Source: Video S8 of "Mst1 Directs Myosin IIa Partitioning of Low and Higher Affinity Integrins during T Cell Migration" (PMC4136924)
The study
The authors use mice carrying a chemically induced point mutation in the kinase gene Mst1 (Mst1h/h, L157R; treated as Mst1-deficient) to ask how Mst1 acts in T cell polarization, adhesion and migration. They compare CD4 T cells from these mice with wild-type cells.

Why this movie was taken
It shows live Mst1h/h mouse CD4 T cells expressing Myosin IIa-GFP (green), a fusion reporting the motor protein that contracts actin filaments. Imaging is by TIRF, which lights up only a thin layer near the ventral membrane touching the substratum, so signal away from that surface is dim or unseen. Related experiments used ICAM-1-coated chambers and the chemokine CCL19; the caption does not restate this for the movie. Single panel, one colour, several cells in the field; a separate movie shows wild-type cells. 36 frames; frame interval not stated, no clock printed. Printed scale bar 25 µm.

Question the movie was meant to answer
Where is Myosin IIa near the ventral membrane of Mst1h/h T cells, and how do its distribution and the cell's shape change over time?

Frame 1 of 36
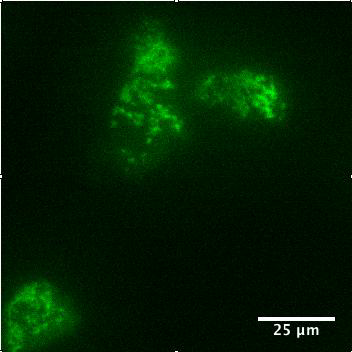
Each CD4 T cell here crawls by pushing out actin at its front while Myosin IIa, assembled into short bipolar filaments, pulls on actin to squeeze the body forward and retract the rear. In migrating T cells generally, myosin concentrates behind the leading edge and often toward the uropod, and contraction must be balanced against integrin adhesion (LFA-1 gripping ICAM-1). Mst1 is known to support that adhesion and polarity, so the movie asks how myosin is arranged at the contact face when Mst1 is lacking.

At this moment Myosin IIa-GFP is assembled near the ventral membrane of every cell in view, as puncta and short strands that are probably filament clusters on cortical actin. The horizontally elongated cell is already asymmetric, with its densest clusters at the end away from its neighbour and sparse signal at the other. The neighbour has a compact mesh at one end, then separated strands, then a few faint puncta; at over 40 µm long it is either a very stretched cell or two touching cells. The corner cell is rounder, with a mesh around a dimmer centre. Dim zones may lack myosin or simply be lifted off the substratum. One frame cannot tell front from rear.

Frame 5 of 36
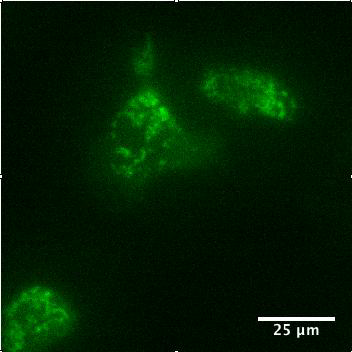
The long cell is migrating, and its two ends now have different jobs. Its rear is the end with the compact Myosin IIa mesh: this mesh narrows and sweeps toward the body, leaving a faint tail with a thin tip, probably membrane still held by integrin adhesions. That coordination favours one stretched cell over two touching cells. The tail now looks separated from the body, but the neck may only have lifted off the substratum.

Meanwhile the opposite side spreads a broad, dim sheet with few myosin clusters, as expected if actin polymerization drives it. Several strands nearly hold position while the rear closes on them, and puncta in the forward part brighten where they are. Filaments therefore probably assemble behind the new front, stay coupled to anchored actin, and join the contracting rear as the cell passes over them.

The elongated cell extends its cluster-rich end a few micrometres, with little retraction opposite. The corner cell only remodels its mesh. Without Mst1, then, this cell can still polarize and contract.

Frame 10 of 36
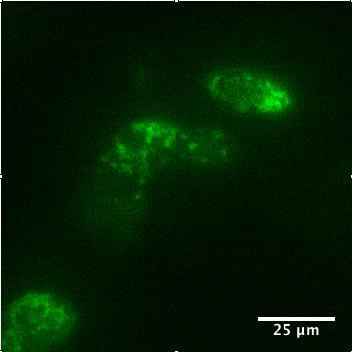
The migrating cell is now running two competing fronts behind one contracting rear. Its lower sheet has advanced roughly 10 µm and stays almost free of Myosin IIa, as expected for actin-driven spreading. The lobe toward the neighbour has slowed to about 1 µm per frame, and only then do Myosin IIa puncta appear inside it and at its rim. Filaments are probably assembling on its cortex and resisting further extension, though a lobe settling onto the substratum would also reveal puncta. A row of clusters between the two protrusions may brace that edge.

The rear mesh keeps pace, moving forward about 10 µm and flattening into a transverse band. The tail dims to a small patch that follows the rear by about 4 µm, so it has probably lifted off the substratum while still attached, though shedding remains possible. T cells on ICAM-1 are known to carry a raised, detached uropod (PMC10651737).

The elongated cell draws in its cluster-poor end by about 2 µm while Myosin IIa condenses at the cluster-rich end, which stops extending and nearly holds its place. This suggests local contraction there. The corner cell shows only modest mesh remodelling and dimming.

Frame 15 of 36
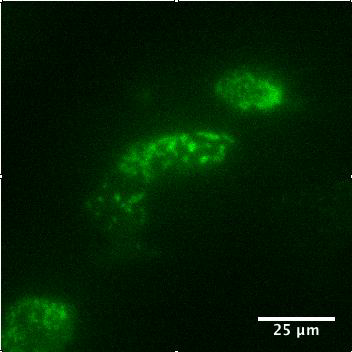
The migrating cell is turning its side lobe from a protrusion into contractile cortex, leaving the lower sheet as its main front. Inside the lobe, Myosin IIa puncta brighten and enlarge almost where they first appeared, and a strand thickens along the rim. This favours local filament assembly on anchored actin over delivery from the rear, though closer settling onto the substratum could add signal. The lobe tip gains only a micron or two, then stops.

The lower sheet advances about 5 µm more. Puncta and a short strand now form several microns behind its dim edge, so protrusion again precedes myosin. The rear band moves forward and merges with the lobe's clusters into one arc.

The faint tail remnant moves forward about 6 µm, staying some 10–15 µm behind the rear. Keeping pace like this favours a lifted but attached tail over a shed fragment.

The elongated cell retracts both ends by 2–3 µm, and its polar cluster spreads into a crescent as it rounds. It leaves a thin, faint process at the cluster-rich end, probably a retraction fibre. The corner cell changes little.

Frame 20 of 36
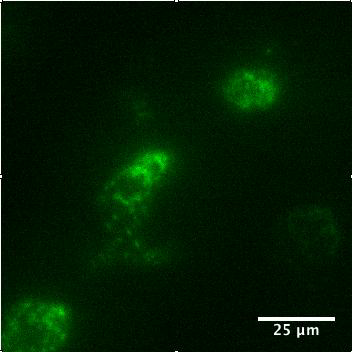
The migrating cell has resolved its competition between fronts: the side lobe collapses and becomes part of the rear. Myosin IIa clusters in the lobe first crowd together while its tip creeps back only a few micrometres. The tip then snaps back about 8 µm per frame, roughly 20 µm overall, gathering the scattered clusters into a compact rear mesh. Slow loading followed by fast release suggests that tension built against integrin adhesions until they yielded. Weak adhesion without Mst1 could favour this, but the movie cannot show it. Compaction alone could explain the brighter mesh, without new myosin.

The lower sheet mostly widens rather than advances, and Myosin IIa puncta now reach close to its edge, as in the lobe when it stalled. A strand midway holds nearly still as the rear closes on it. The detached-looking tail still follows.

The elongated cell rounds further, and its polar crescent disperses, so it is losing polarity. A single Myosin IIa punctum appears just beyond its rounded edge, the first sign of a possible new process. A fourth, dim cell becomes visible, probably settling or crawling into contact.

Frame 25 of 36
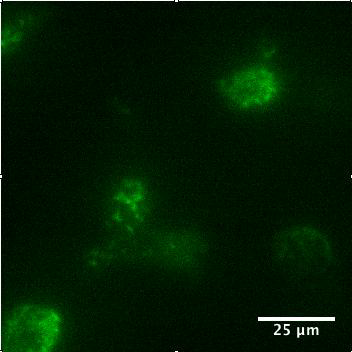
The migrating cell is splitting its front again while Myosin IIa keeps hauling up the rear. The rear advances roughly 10 µm and closes on the midway strand, which again barely moves. The dense rear mesh opens into a smaller, dimmer ring, so its filaments are probably disassembling or lifting off the substratum.

The front divides into two unlike lobes. One keeps discrete puncta that brighten at its tip, as the side lobe did when it stalled. The other swells out within a frame or two and then holds, filled with smooth Myosin IIa signal, probably unassembled cytosolic myosin in a thick, loosely attached or bleb-like protrusion. An overlapping second cell is possible.

The faint tail remnant drifts sideways and stops following as the gap to the rear widens to about 20 µm. Either the tether is stretching or the remnant is no longer attached.

The rounded cell grows a narrow process: Myosin IIa accumulates at the isolated punctum and then bridges it to the cell body. The dim cell shifts about 5 µm, with a Myosin IIa arc along its trailing side, so it too is polarized. The corner cell compacts slightly, and a new cell enters at the upper edge of the field, far from the others.

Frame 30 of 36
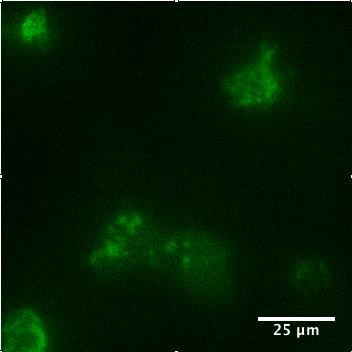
The migrating cell is now committing to its smooth lobe as the main front. That lobe advances roughly 9 µm in gradual steps, and such sustained growth makes a single bleb less likely. Myosin IIa puncta accumulate behind its dim edge, and the first stays nearly still as the front moves on, again suggesting local assembly on anchored actin. In the other lobe, Myosin IIa brightens into a dense cluster while the tip stalls, much as the side lobe did before collapsing. The rear closes another 10 µm or so, breaking into separate clusters. The tail remnant resumes its forward drift while it dims, and is below detection by the end, as a tail lifting farther from the surface would be; a shed fragment is not excluded.

The rounded cell becomes asymmetric again as Myosin IIa fills the neck of its narrow process, whose tip barely moves. The newcomer spreads into the field, then draws in its trailing end and compacts while its inner edge creeps on. The dim cell shifts about 8 µm while its footprint shrinks and fades, probably partial detachment. The corner cell's visible edge retreats about 4 µm.

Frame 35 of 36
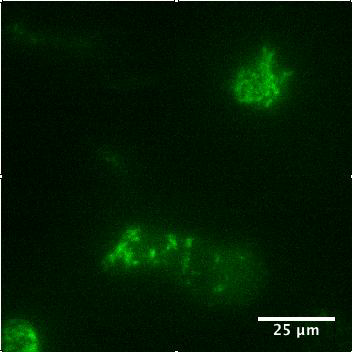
The migrating cell is now polarized along a single axis, with the smooth lobe as its front and the rival lobe absorbed into the rear. The front gains about 10 µm, while the stalled lobe's dense cluster and the rear clusters join into one oblique Myosin IIa mesh that creeps forward about 4 µm. This lobe did not snap back as the side lobe did, so stalling with myosin build-up need not end in abrupt release. Behind the front, puncta line up into a transverse row that barely moves, and new puncta then form several microns ahead, suggesting successive rounds of filament assembly on anchored actin. The faint tail patch reappears about 20 µm behind the rear, farther along its earlier course. It probably came back down within TIRF range, which favours a lifted tail still carried by the cell.

Signal sharpens in most cells, so some brightening may be focus or TIRF depth.

The rounded cell draws in one side by about 2 µm and extends a second short process. The newcomer's compact footprint collapses into a long, faint strand, probably a thin process still in contact after its body lifted, and a second faint strand appears beyond its tip. The dim cell's contact thins to scattered spots that keep moving the same way, so it is crawling on with little contact rather than clearly detaching.

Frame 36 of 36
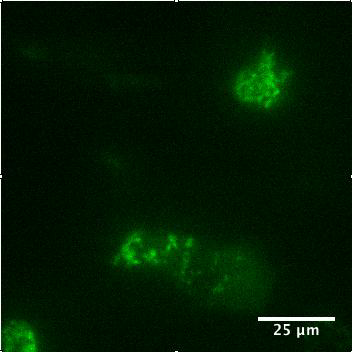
The migrating cell finishes the movie still polarized, with contraction pulling up the rear while the smooth front keeps spreading. The rear's trailing corner moves forward about 2–3 µm in this single step, compared with about 4 µm over the previous five frames, so its retraction is uneven, perhaps because adhesions yield intermittently. The oblique Myosin IIa mesh curls into an arc open toward the front, leaving a small dim cluster behind its trailing corner. The faint tail patch moves forward about 1 µm, still roughly 20 µm behind.

Ahead of the arc, the separate clusters and the transverse row barely move, again consistent with coupling to anchored actin. The front gains about 2 µm, close to its recent pace, and the punctum low in it lengthens into a short strand while its neighbour dims, so filament clusters there are still remodelling.

The rounded cell's longer process shortens by about 1 µm, a change too small to interpret. The newcomer's first strand shifts and fades while the second persists and brightens slightly, so contact is moving along a thin process rather than being lost altogether. The dim cell's spots remain faintly visible farther along its path. Thus Mst1h/h cells can establish a contractile rear; whether it is less stable than normal needs the wild-type movie.

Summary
Each CD4 T cell moves by extending an actin-rich front (actin is not labelled) while Myosin IIa filaments contract the cortex behind it. One cell shows this cycle best. By frame 5 its rear carries a compact Myosin IIa mesh and its front spreads with few clusters. By frame 10 it runs two competing fronts; the side lobe stalls, fills with puncta by frame 15, and snaps into the rear by frame 20. The front splits again by frame 25. The smooth lobe wins, and its rival merges gradually into the rear by frame 35. Over the movie the rear mesh travels about 60 µm, while clusters farther forward barely move until the rear reaches them.

The other cells differ. The elongated cell rounds up by frame 20, then grows short processes (frames 20–36). The dim cell crawls steadily with a trailing Myosin IIa arc (frames 20–25), and its contact shrinks to faint moving spots by frames 33–36. The newcomer enters, compacts, and by frame 32 leaves only long, thin strands in contact. The corner cell's visible footprint shrinks as it moves toward or beyond the field edge.

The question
Myosin IIa lies near the ventral membrane as puncta, strands and meshes. In the migrating cell it is densest at the rear (frames 5, 20 and 36), with separate clusters through the midbody and little at advancing edges. It also builds up in lobes that stall (frames 10–15 and 25–30). Shape alternates between branched and single-axis forms. The rounded cell spreads its polar cluster more evenly (frames 10–20), then becomes asymmetric again (frame 30).

The movie answers the descriptive question partly: TIRF misses lifted cortex, the frame interval is unknown, and only one well-labelled cell migrates far. In the companion wild-type movie (Video S7, 12 frames), the main cell also keeps its clusters toward the rear, behind a smooth front that is mostly a single broad lobe from frame 3. Rear enrichment is therefore not special to the mutant. The repeated front splitting may be, but one main migrating cell per genotype cannot establish it.

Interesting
First, Myosin IIa clusters brighten nearly in place and stay there while the cell passes over them (frames 5–36). This could mean filaments assemble on actin anchored to adhesions. I am fairly confident they are stationary, less so about anchoring. Two-colour TIRF with talin or LFA-1, plus photobleaching, would test it.

Second, stalled lobes gain Myosin IIa before being absorbed, one abruptly (frames 15–20) and one gradually (frames 30–35). Myosin may select the surviving front, or merely follow a stall. Confidence is low with two cases. Local photo-inactivation of blebbistatin, or optogenetic RhoA activation in one lobe, could separate these. Blebbistatin is sensitive to blue light (PMC4886532), so myosin would need a red or far-red tag instead of GFP.

Third, a faint Myosin IIa patch trails the rear by roughly 10–20 µm. It advances about 11 µm between frames 10 and 20, falls behind, dims below detection around frame 30, and returns on the same course in frames 32–36. A lifted tail still carried by the cell is now more likely than a shed fragment: T cells on ICAM-1 are known to hold the uropod off the surface (PMC10651737), and a similar faint patch trails the wild-type cell. I see only a weak hint of a tether. A membrane dye with fast confocal stacks would settle it.

